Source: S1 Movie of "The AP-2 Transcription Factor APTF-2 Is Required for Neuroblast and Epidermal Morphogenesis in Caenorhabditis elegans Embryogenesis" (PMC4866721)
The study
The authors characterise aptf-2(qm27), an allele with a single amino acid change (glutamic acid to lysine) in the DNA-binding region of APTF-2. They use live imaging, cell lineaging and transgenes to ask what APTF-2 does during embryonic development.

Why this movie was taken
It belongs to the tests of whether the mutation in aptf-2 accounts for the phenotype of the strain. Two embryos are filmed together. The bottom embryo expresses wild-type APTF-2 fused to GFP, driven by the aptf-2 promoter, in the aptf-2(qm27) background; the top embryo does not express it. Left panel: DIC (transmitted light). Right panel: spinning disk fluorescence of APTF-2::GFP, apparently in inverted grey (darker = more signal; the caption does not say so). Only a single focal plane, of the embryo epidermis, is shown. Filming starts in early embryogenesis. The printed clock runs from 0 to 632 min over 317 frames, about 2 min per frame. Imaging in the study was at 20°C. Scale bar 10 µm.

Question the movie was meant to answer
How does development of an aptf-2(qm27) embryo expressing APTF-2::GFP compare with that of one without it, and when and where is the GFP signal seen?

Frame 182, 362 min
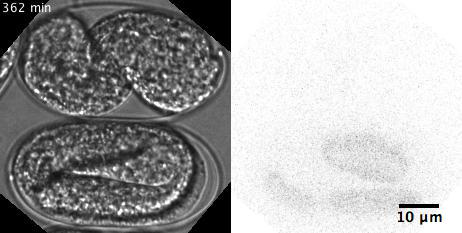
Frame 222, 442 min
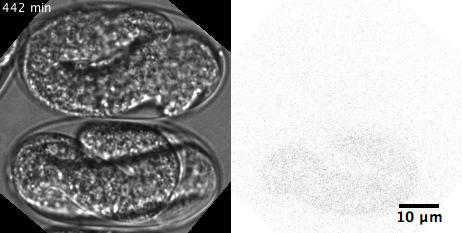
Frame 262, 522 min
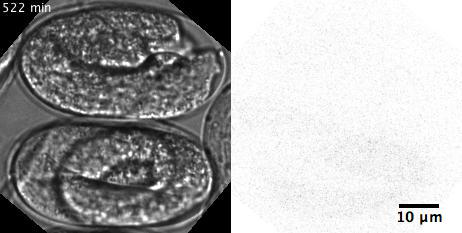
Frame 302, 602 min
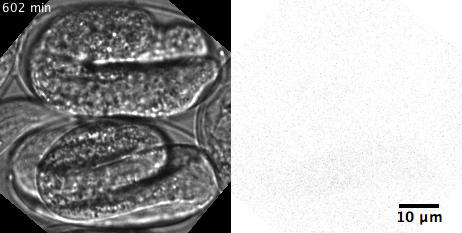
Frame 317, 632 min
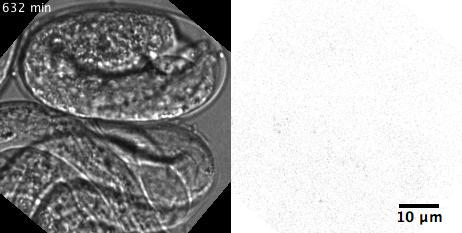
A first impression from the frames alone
Arrest near twofold despite nearly five hours of active contraction. Frames: muscle-driven posture changes begin at about 344 min and are still seen late in the movie, yet the embryo gains no clear length after roughly 480 min and is unhatched. Established: paralysed embryos also stop near twofold, through lack of contraction. Inference: here force is generated but not fixed as length. Possible causes are failed mechanical signalling from muscle to epidermis, failure to lock in shape changes between contractions, or uneven tension that dissipates force.

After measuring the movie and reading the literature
Mutant worm embryo keeps twitching but stays short
One mutant worm embryo began twitching while still unusually short, grew for about two more hours as it moved, then stayed under twice the eggshell length although it kept moving to the end of the film; why it stopped growing was not tested.

What cannot be tested comes first. The film has one focal plane, a frame every two minutes, and no muscle, actin or attachment marker in the unrescued embryo. It cannot show whether contraction strain is transmitted, held or lost, so the first reader's causes stay untested. All measured claims rest on one unrescued embryo and one rescued sibling.

The upper embryo does twitch to the end. Image decorrelation is flat at 0.16 until about 344 min, then stays near 0.58, compared with 0.62 in the rescued embryo after its onset at 304 min. Head, mid body, bend and tail all change.

The claim of nearly five hours of contraction without length fails. Traced lengths are 1.31 egg lengths at the first twitch, 1.50 at 398 min, 1.69 at 430 and 1.77 at 486, then 1.74-1.77 to 598 min (tracing sd about 0.06). It grew for about 140 min while twitching and was flat for about 110 min. Limb thickness stays nearly constant, which argues against large growth hidden by coiling, although the lower limb thins by a few pixels. Not hatching means little, since filming stops 288 min after the mutant's onset and the sibling hatched about 320 min after its own.

The sibling was about 1.58 egg lengths at its onset, within a range of 1.50-1.78 in the surrounding minutes. The mutant lagged about 16 min at ventral indentation, 40 at the first twitch and 100 at 1.5-fold. Twitching thus began in a short body. I infer slow, incomplete early elongation; muscle-independent growth normally reaches 1.75- to 2-fold, so a failed muscle-driven ratchet is not required.

Other movies are mixed. The S2 mutant moves while short, then quietens; the S4 aptf-4 knockdown keeps moving; the leaking S3 mutant stops. Persistent strong movement is therefore seen in 1 of 3 qm27 embryos filmed here.

The paper reports approximately twofold arrest, the delay, and missing epidermal and muscle divisions. The rescue figure and table hold lethality only. I found no description of contraction in what I read. The nearest known result is that pix-1, pak-1 and let-502 embryos are also shorter when muscles start. What remains is a single-embryo detail for aptf-2, not a new principle.

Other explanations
1. Contraction strain not locked in, or muscle-to-epidermis signalling failure (first reader). FOR: about 110 min of motion without measurable lengthening. AGAINST: net gain during the first 140 min of contraction; no net retraction between traced frames; the 1.75 plateau lies within the muscle-independent range given in print (comma to 1.75; 1.2 to 2). Cannot be tested at 2 min per frame. About 17%.
2. Muscles too few or weak. FOR: C/D divisions missing in some embryos; weak twitching goes with twofold arrest in pha-1; mid-body motion declines. AGAINST: all regions move, decorrelation close to the sibling, but amplitude is not measured. About 12%; may contribute.
3. Delay only, later growth or hatching. FOR: film ends early for the mutant; 44% of qm27 embryos hatch. AGAINST: length flat for about 110 min. About 7%.
4. Artefact (coiling, focus, pushing by neighbour). AGAINST: limb thickness nearly constant, onset abrupt and 19 frames after the neighbour's, shell stays put. About 4%.

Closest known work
Nearest for the part that goes beyond the source: PMC3986101 (opened). Same: pix-1, pak-1 and let-502 embryos are slower and significantly shorter when body-wall muscles start contracting, with short arrested animals. Differs: gene, and many embryos measured there. Left as new: only that one aptf-2(qm27) embryo behaves this way, with continued movement at a flat length.
PMC4866721 (source, opened): same arrest and delay; contraction not described in what I read.
PMC8551626 (opened): pha-1, slow elongation, 55% stop at twofold, delayed and weak twitching.
PMC2553197 (opened): eps-8 embryos move vigorously yet stop at 2.5- to 3-fold, partly retract and stop moving; vab-19 stops at twofold. Differs: no retraction here, motion persists.
PMC11189629 (opened): model of muscle-driven elongation, retraction in a pak-1 background.
PMC6027879 (opened): early phase 1.2- to 2-fold; muscle not needed.
PMC8133775 (opened): twitching used to score viability in morphogenesis mutants.
Lardennois 2019 (viscoplastic lock): searched, not found in the collection, known only through citations.

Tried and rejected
Contraction rate or strength: decorrelation saturates. Strain recovery: not resolvable. Posture recurrence (0.65-0.68 at 344-478 min, 0.78-0.81 later): confounded by the growth stop, and named frame pairs ranged 0.48-0.86, so not claimed. Measured lengths in S2-S4: not made, views rotate. Large hidden lengthening: unlikely on limb thickness; a few per cent not excluded. Neighbour pushing and duplicated frames: rejected. Failure to hatch as evidence of arrest: rejected.

